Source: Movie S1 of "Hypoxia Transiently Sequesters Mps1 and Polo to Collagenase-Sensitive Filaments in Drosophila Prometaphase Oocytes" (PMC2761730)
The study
The authors image fly oocytes in prometaphase of meiosis, change the oxygen supply, and examine where Mps1 and Polo, two cell cycle kinases also known from kinetochores, are found in the cell.

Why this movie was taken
It follows one live stage 13 oocyte carrying GFP-Mps1 (greyscale, brighter means more GFP-Mps1) through a change of gas. The oocyte lies in halocarbon oil under an oxygen-permeable membrane, anterior end to the upper right, posterior to the lower left; it is larger than the field. CO2 had already been flowing before filming, so the first frame is hypoxic. The gas was turned off just after 0:00, restoring air, and turned on again after 13:30 until the end at 30:00. Each time point is a deconvolved maximum projection of a 2 µm stack, taken every 90 s; frames are repeated in the file. Clock at lower left; scale bar marked 20 (presumably µm).

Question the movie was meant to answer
Does the distribution of GFP-Mps1 in the oocyte depend on oxygen supply, and if so where and how fast does it change?

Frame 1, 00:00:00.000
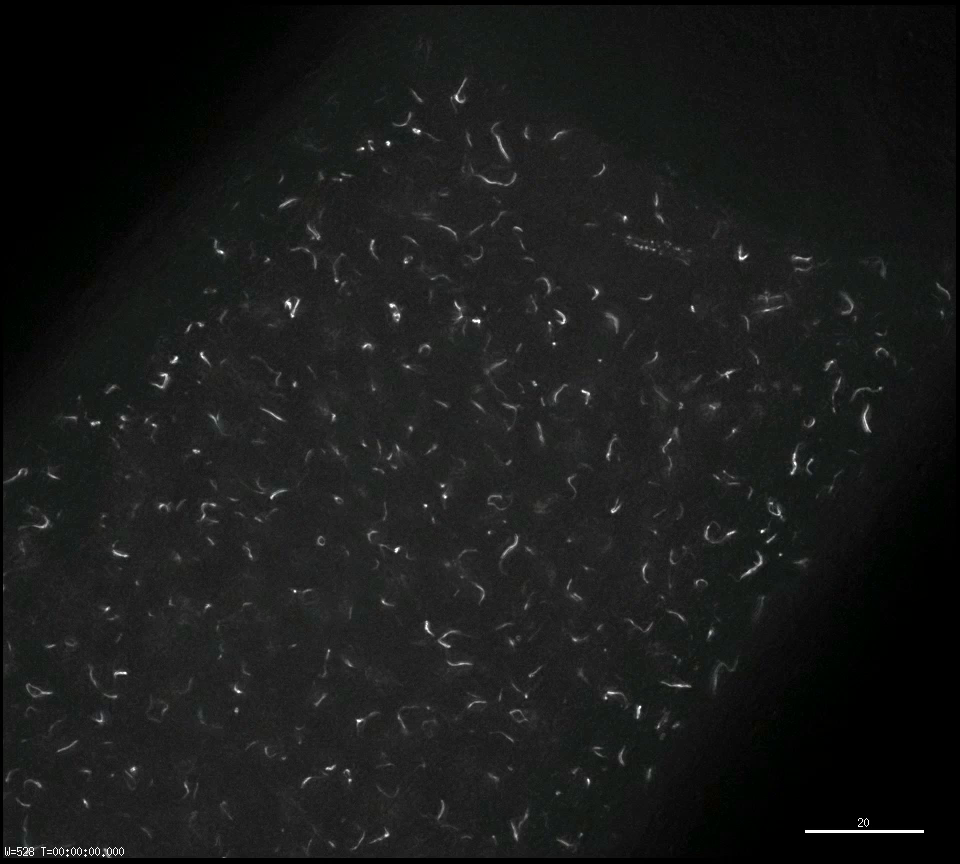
The cell is a stage 13 *Drosophila* oocyte in prometaphase of meiosis I, with a large yolky cytoplasm and a single small spindle near its anterior end. Fly oocytes build this spindle without centrosomes, and the chromosomes organise the microtubules. Mps1 is a kinase known from kinetochores, where it supports checkpoint signalling and, in fly oocytes, proper segregation of homologs. An oocyte this size also holds a large maternal supply of protein, so much of its Mps1 could be kept away from the chromosomes. The experiment asks whether oxygen supply sets where that pool resides.

After CO2 exposure, the hypoxic oocyte holds much of its visible GFP-Mps1 in hundreds of separate short filaments, straight, curved or nearly ring-shaped and mostly a few micrometres long. They lie throughout the imaged cytoplasm out to the cell edge, over only a faint diffuse signal, so this is neither a kinetochore pattern nor an obvious continuous network. Near the anterior, one elongated cluster of small dots, roughly 10 µm long, is probably the meiotic spindle with Mps1 at kinetochores or nearby. One frame cannot show that hypoxia caused the filaments, and CO2 may also acidify the cytoplasm. Restoring air will test whether the assemblies are reversible.

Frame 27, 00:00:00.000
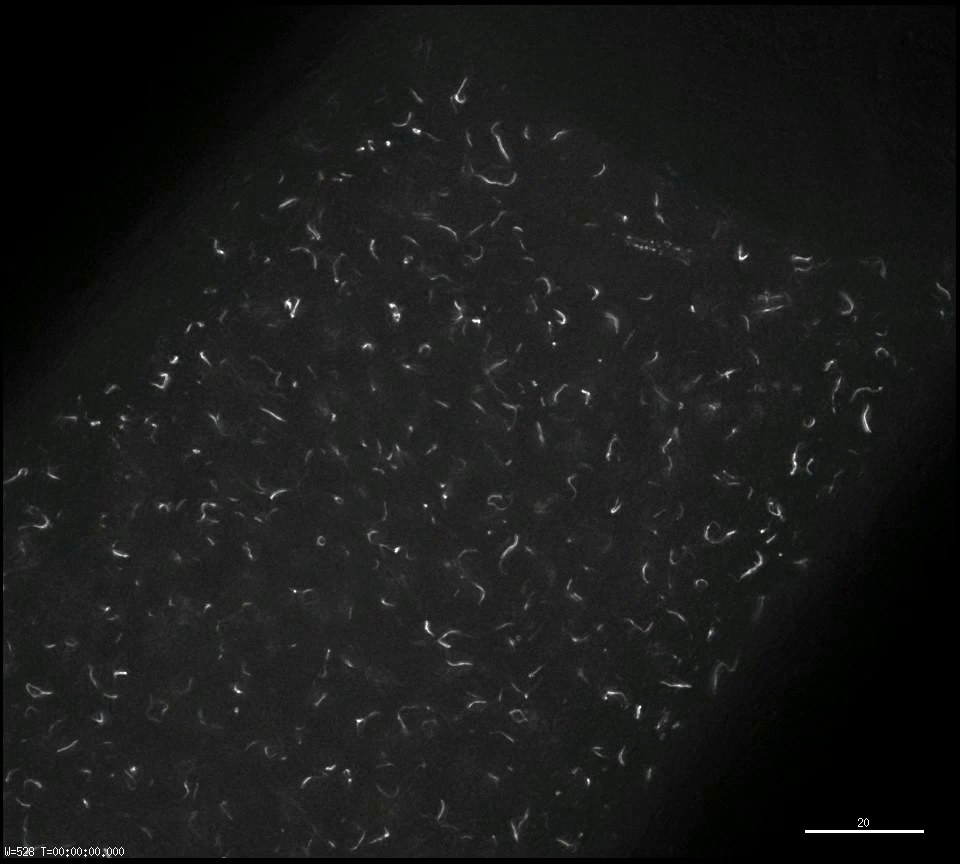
The oocyte is still at the same hypoxic instant: the clock remains at 0:00 and the file is repeating one time point, so no biological time has passed. The unchanged GFP-Mps1 filaments therefore say nothing about whether these assemblies are stable or constantly exchanging protein.

This remains the baseline before air returns, with filaments throughout the cytoplasm and the dotted cluster, probably the spindle, near the anterior. Within that cluster, the GFP-Mps1 dots form roughly parallel rows along its length, which is different from the smooth curved filaments around it. Mps1 therefore seems to occupy two kinds of site, and these may respond differently to oxygen. The next real sample comes 90 s later, so a faster response would appear as a single step with its intermediate stages missed.

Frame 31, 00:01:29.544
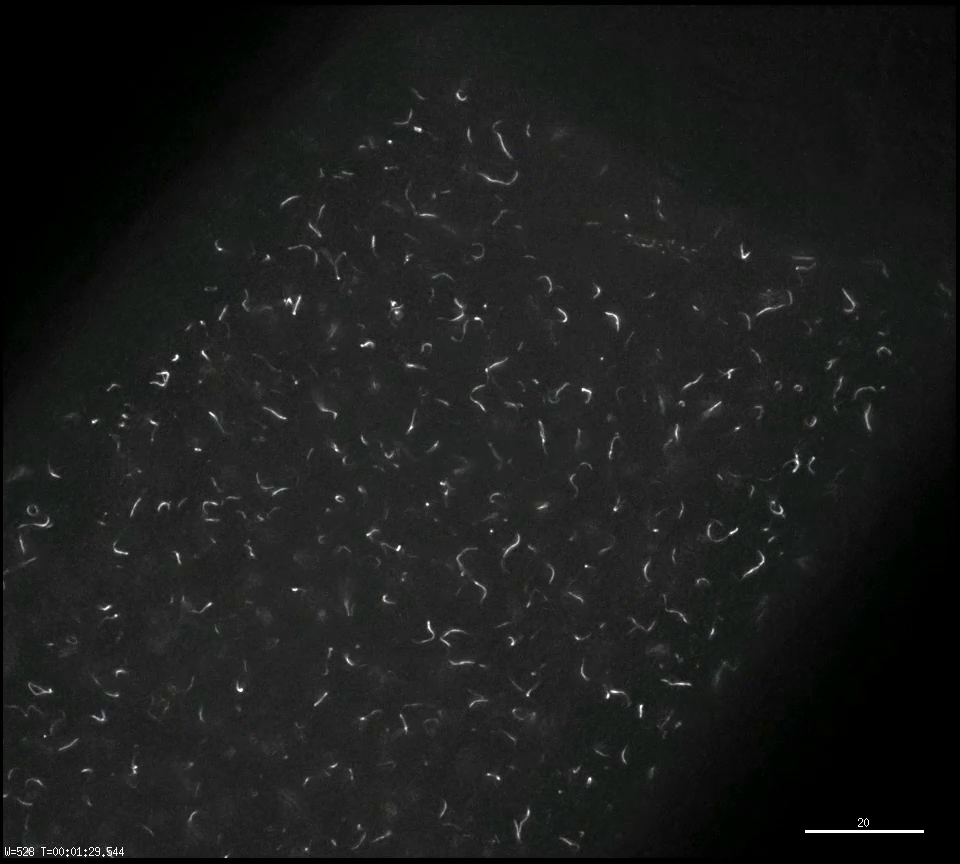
The oocyte still holds its GFP-Mps1 in filaments about 90 s into the return of air, so any response to oxygen has not yet visibly dissolved them. Many filaments keep their place and shape, including curved and paired ones deep in the cytoplasm, with little drift. Individual assemblies therefore last at least this long, though their Mps1 molecules could still be exchanging with the soluble pool. Their staying put also argues against vigorous streaming carrying them through the cytoplasm.

Some filaments look longer or sharper while others, especially near the cell edge, fade. With a stack only 2 µm deep, a small focus shift could explain this mixture better than growth or loss. The dotted cluster, probably the spindle, also looks dimmer and thinner, but the same caution applies. The lag may reflect residual CO2 clearing, oxygen diffusing in and metabolism recovering before Mps1 can be released.

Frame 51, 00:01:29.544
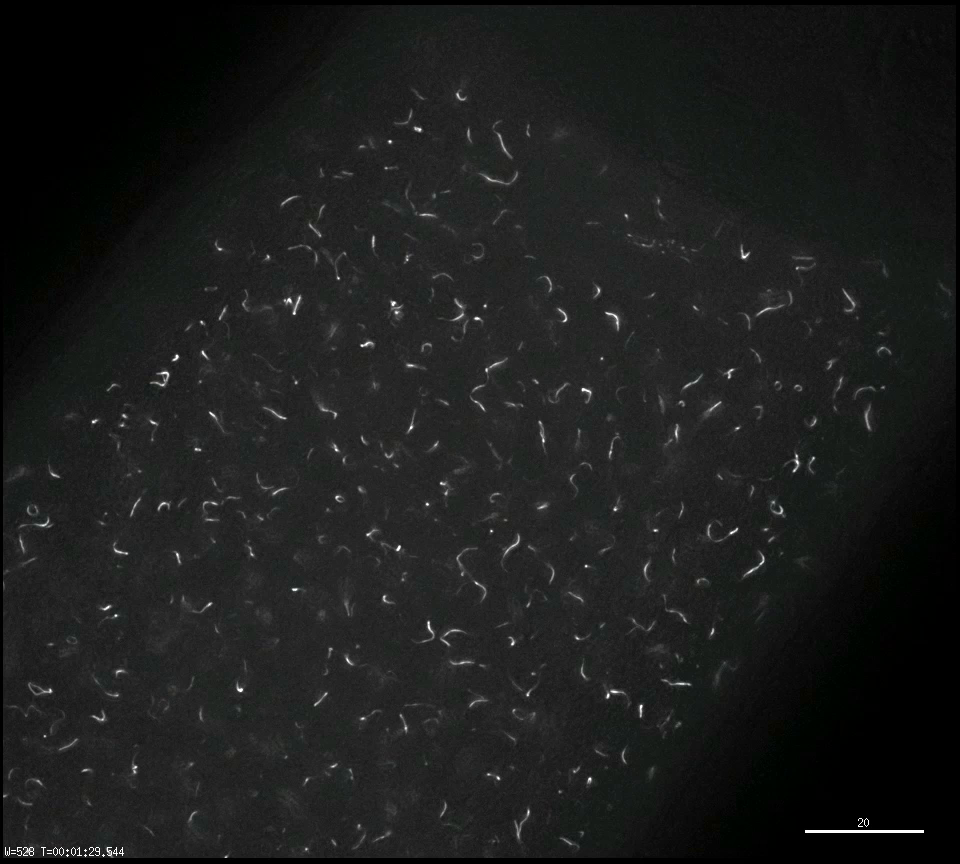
The oocyte is still at 90 s of restored air. The clock has not advanced and every GFP-Mps1 filament is where it was, so this is the same time point repeated and tells us nothing further about how stable the filaments are or how fast they respond.

At this time point, the cytoplasm still holds both arcs and nearly closed rings a few micrometres or less across, alongside straighter rods. This range of shapes suggests that the assemblies either bend easily or lie against curved surfaces, such as yolk granules or other organelles. GFP-Mps1 alone cannot separate these, because neither membranes nor microtubules are labelled. The dotted rows near the anterior, probably the spindle, are still distinct from the filaments. Whether oxygen releases Mps1 from the filaments has to be judged from the next 90 s sample onward.

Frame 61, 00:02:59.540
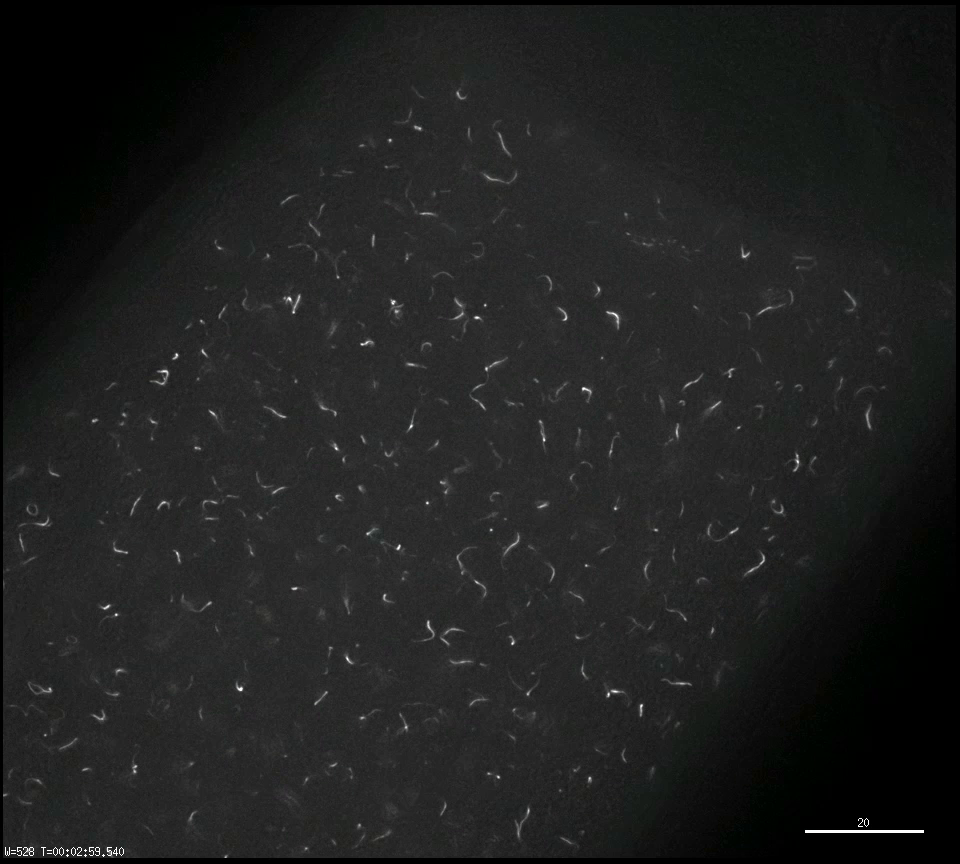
The oocyte is probably starting to release Mps1 from its filaments, about three minutes into restored air. Across the cytoplasm most GFP-Mps1 filaments are thinner and have lost about a third of their brightness, and several faint arcs and small rings near the cell edge have almost gone, while the diffuse cytoplasmic signal has risen slightly. Bleaching alone should not raise that diffuse signal, so the pairing fits movement from filaments into a soluble pool, although tissue outside the oocyte brightens a little too, so display rescaling could contribute.

The surviving filaments fade in place, keeping their bends and neighbours. That looks more like subunits leaving along the length than steady shortening from the ends or transport away. Recovering ATP or altered phosphorylation might loosen the assemblies, but the movie cannot identify the trigger. The dotted rows, probably on the spindle, keep their layout but dim by a similar share, with the brightest dots down by more than a third. Spindle sites and filaments therefore seem to release Mps1 together.

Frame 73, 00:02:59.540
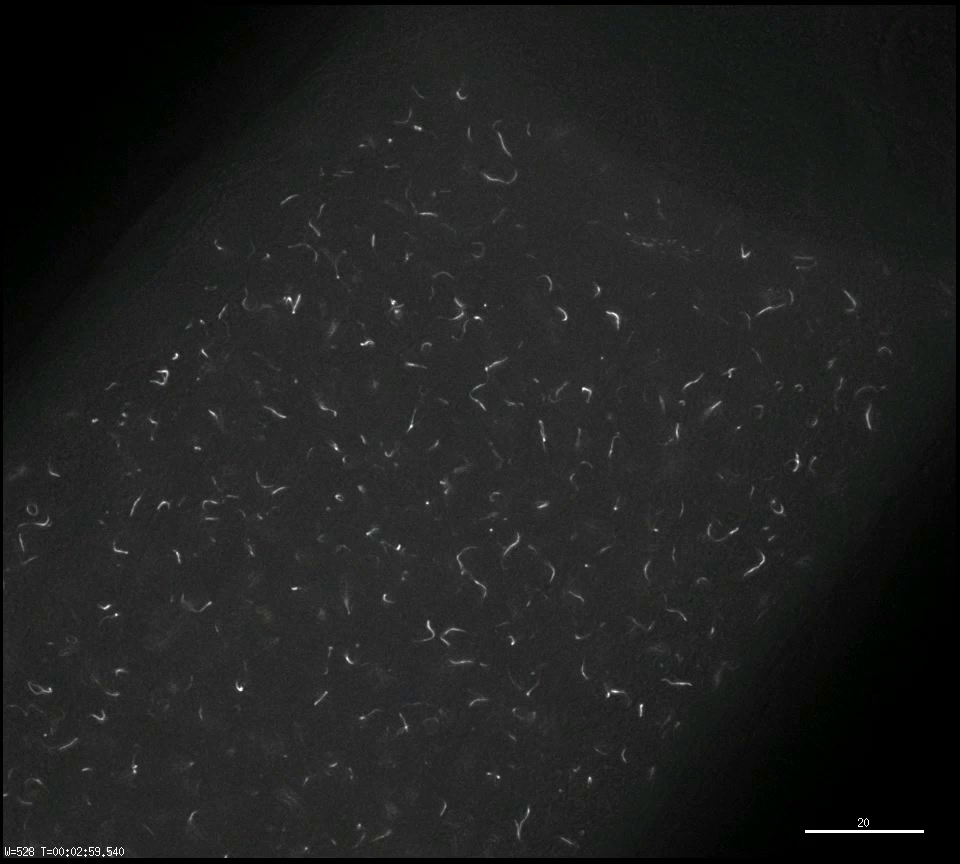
The oocyte is still at about three minutes of restored air. The clock has not advanced and the GFP-Mps1 filaments are the same in place, shape and brightness, so this repeated time point neither strengthens nor weakens the case that Mps1 has begun to leave them.

At this moment Mps1 is unevenly spread within single filaments: several near the cell edge carry a bright end or bend and trail off into a much fainter tail. Mps1 may be packed more densely there, or several strands may overlap. A filament tilting out of the thin stack would look similar, so the faint tails cannot yet be read as partly dissolved ends. If release is under way, the next sample should show both bright and faint parts losing Mps1 while the diffuse cytoplasmic pool rises further.

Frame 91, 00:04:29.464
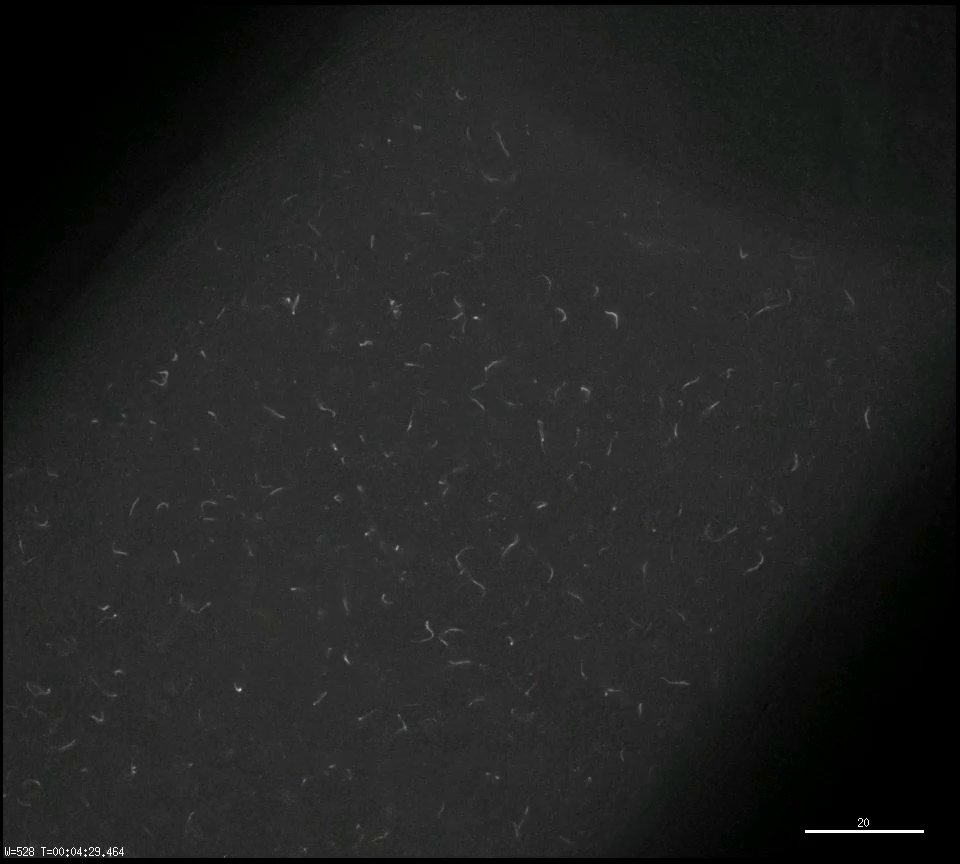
The oocyte is now clearly releasing Mps1 from its filaments. Between 3 and 4.5 minutes of restored air, GFP-Mps1 dims in nearly all of them, many of the faintest arcs and rings disappear, and the diffuse cytoplasmic signal rises again. Both dense bends and faint tails lose signal, as release predicted. Display rescaling could exaggerate the contrast, but losses this widespread alongside a brighter cytoplasm are hard to explain by bleaching or focus alone.

Filaments fade at both the edge and the interior, keeping roughly a fifth to a third of their brightness at 1:30 everywhere, so no sharp front of oxygen crosses the cell. The survivors keep their positions and much of their length, again favouring loss along the filament, probably because Mps1 loses affinity for the assembly as metabolism recovers. Whether an unlabelled scaffold remains is unknown.

The dotted rows, probably on the spindle, have also faded to a faint streak, in step with the filaments. One cell-wide change could therefore be releasing Mps1 from both kinds of site, although the brighter background or a focus shift may hide some of what remains.

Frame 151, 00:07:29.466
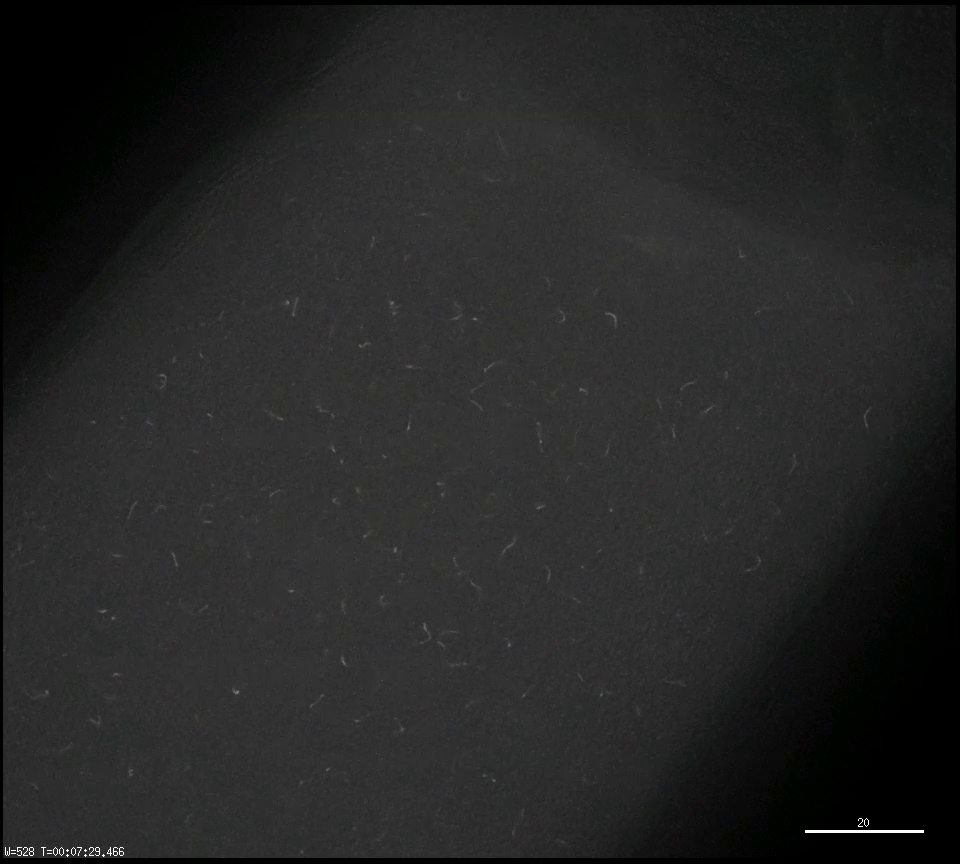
The oocyte keeps moving Mps1 from filaments into the soluble pool, and by 7.5 minutes in air most of the filament population is faint or gone. GFP-Mps1 loss continues over both 90 s steps while the diffuse signal rises modestly. Regions outside the oocyte also brighten somewhat, so display rescaling probably contributes to that rise. The survivors are largely those that were brightest before, as expected if all filaments lose Mps1 together and the richest take longest to disappear.

Survivors still hold their positions. A large U-shaped filament near the lateral edge breaks into faint pieces rather than simply shortening, which supports loss along the length. One angular filament near the opposite edge rounds into an open ring as it fades, so at least some filaments can change shape as they disassemble.

Near the anterior, the probable spindle now shows only a soft, elongated haze without distinct dots. Mps1 may have left its concentrated sites there, leaving a weak spindle-associated pool, although defocus could also blur the dots.

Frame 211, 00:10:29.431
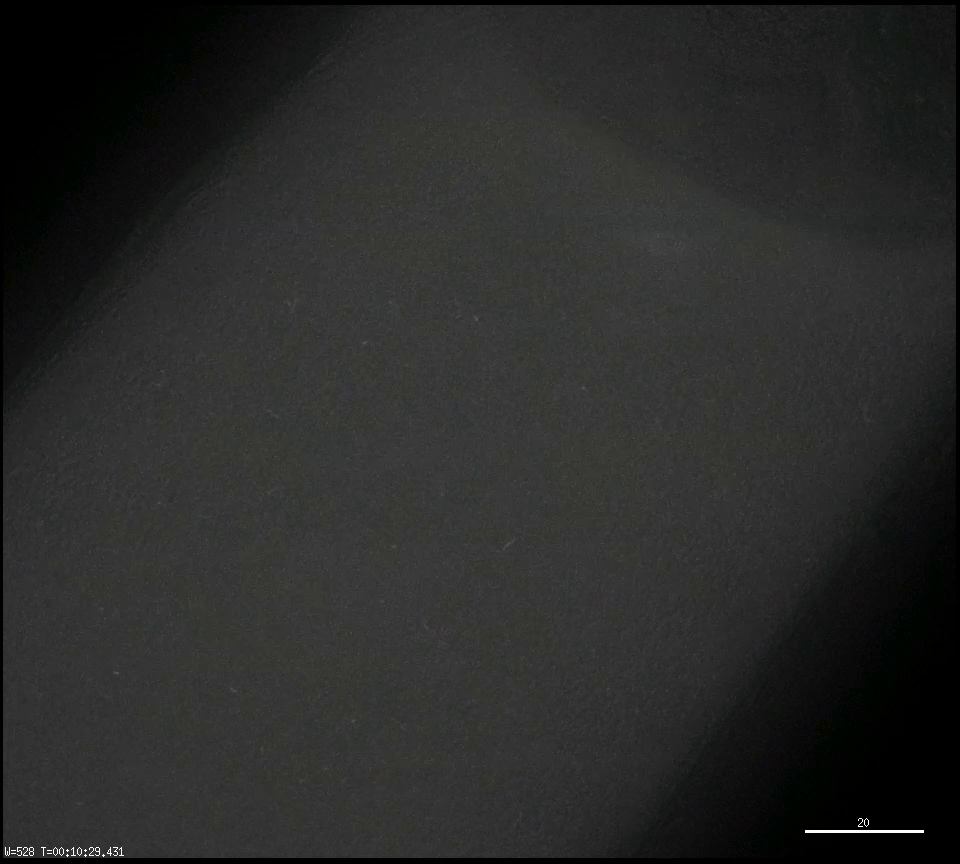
The oocyte has now almost finished releasing Mps1 from its filaments, about 10.5 minutes into restored air. By 9 minutes GFP-Mps1 is left mainly in faint arcs and dots, and 90 s later only a few specks and one short rod stand out. These remnants sit where filaments lay before, so the last Mps1 leaves in place, probably from its densest stretches. The diffuse cytoplasmic signal stays as bright or slightly brighter, which favours dispersal into a soluble pool over bleaching or wholesale degradation. After a lag of one to three minutes, the response to air has thus taken several minutes to spread through the whole population.

Near the anterior, the probable spindle keeps a soft Mps1 haze at all three time points. As filaments vanish around it, a weak spindle-associated pool that outlasts them looks more likely, though no kinetochore-like dots are resolved. Returning CO2 will test whether hypoxia rebuilds the filaments.

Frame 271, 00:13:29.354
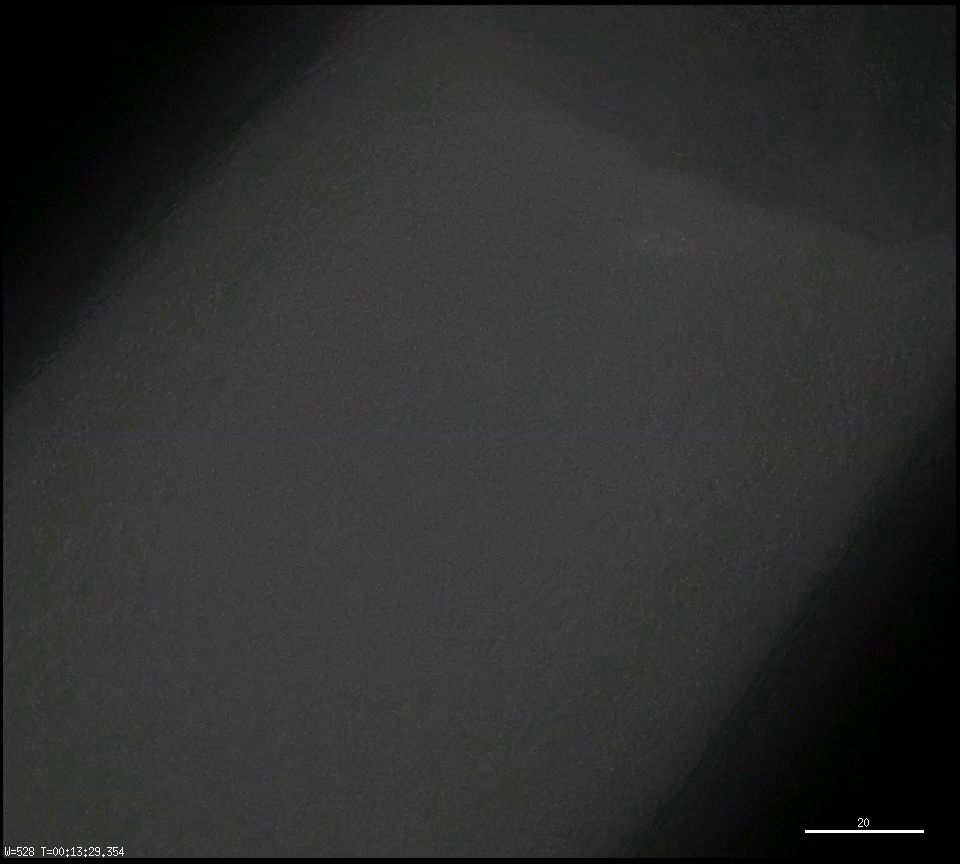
The oocyte has finished releasing Mps1 from its filaments, and by 13.5 minutes in air the imaged cytoplasm holds an almost uniform, apparently soluble pool. The last GFP-Mps1 specks and the short rod in the interior fade by 12 minutes, and none clearly reappears 90 s later. The diffuse signal keeps rising slightly after 10.5 minutes, but almost nothing was left in filaments to supply it and tissue outside the oocyte brightens too, so this late rise is probably not further release. A display change, or GFP itself brightening as CO2 acidity clears, could explain it. The pool at least does not fall, which argues against wholesale destruction of Mps1. Loss of even the densest remnants suggests that normoxic cytoplasm does not favour the assemblies, but a scaffold without Mps1 would be invisible here.

Near the anterior, the probable spindle keeps its weak, elongated Mps1 haze, now with two faint grains about 6 µm apart that barely clear the background. Some Mps1 therefore stays there without the filaments.

This is the last sample before CO2 returns, so it is the aerobic baseline for testing whether filaments re-form, and whether they do so at their old sites.

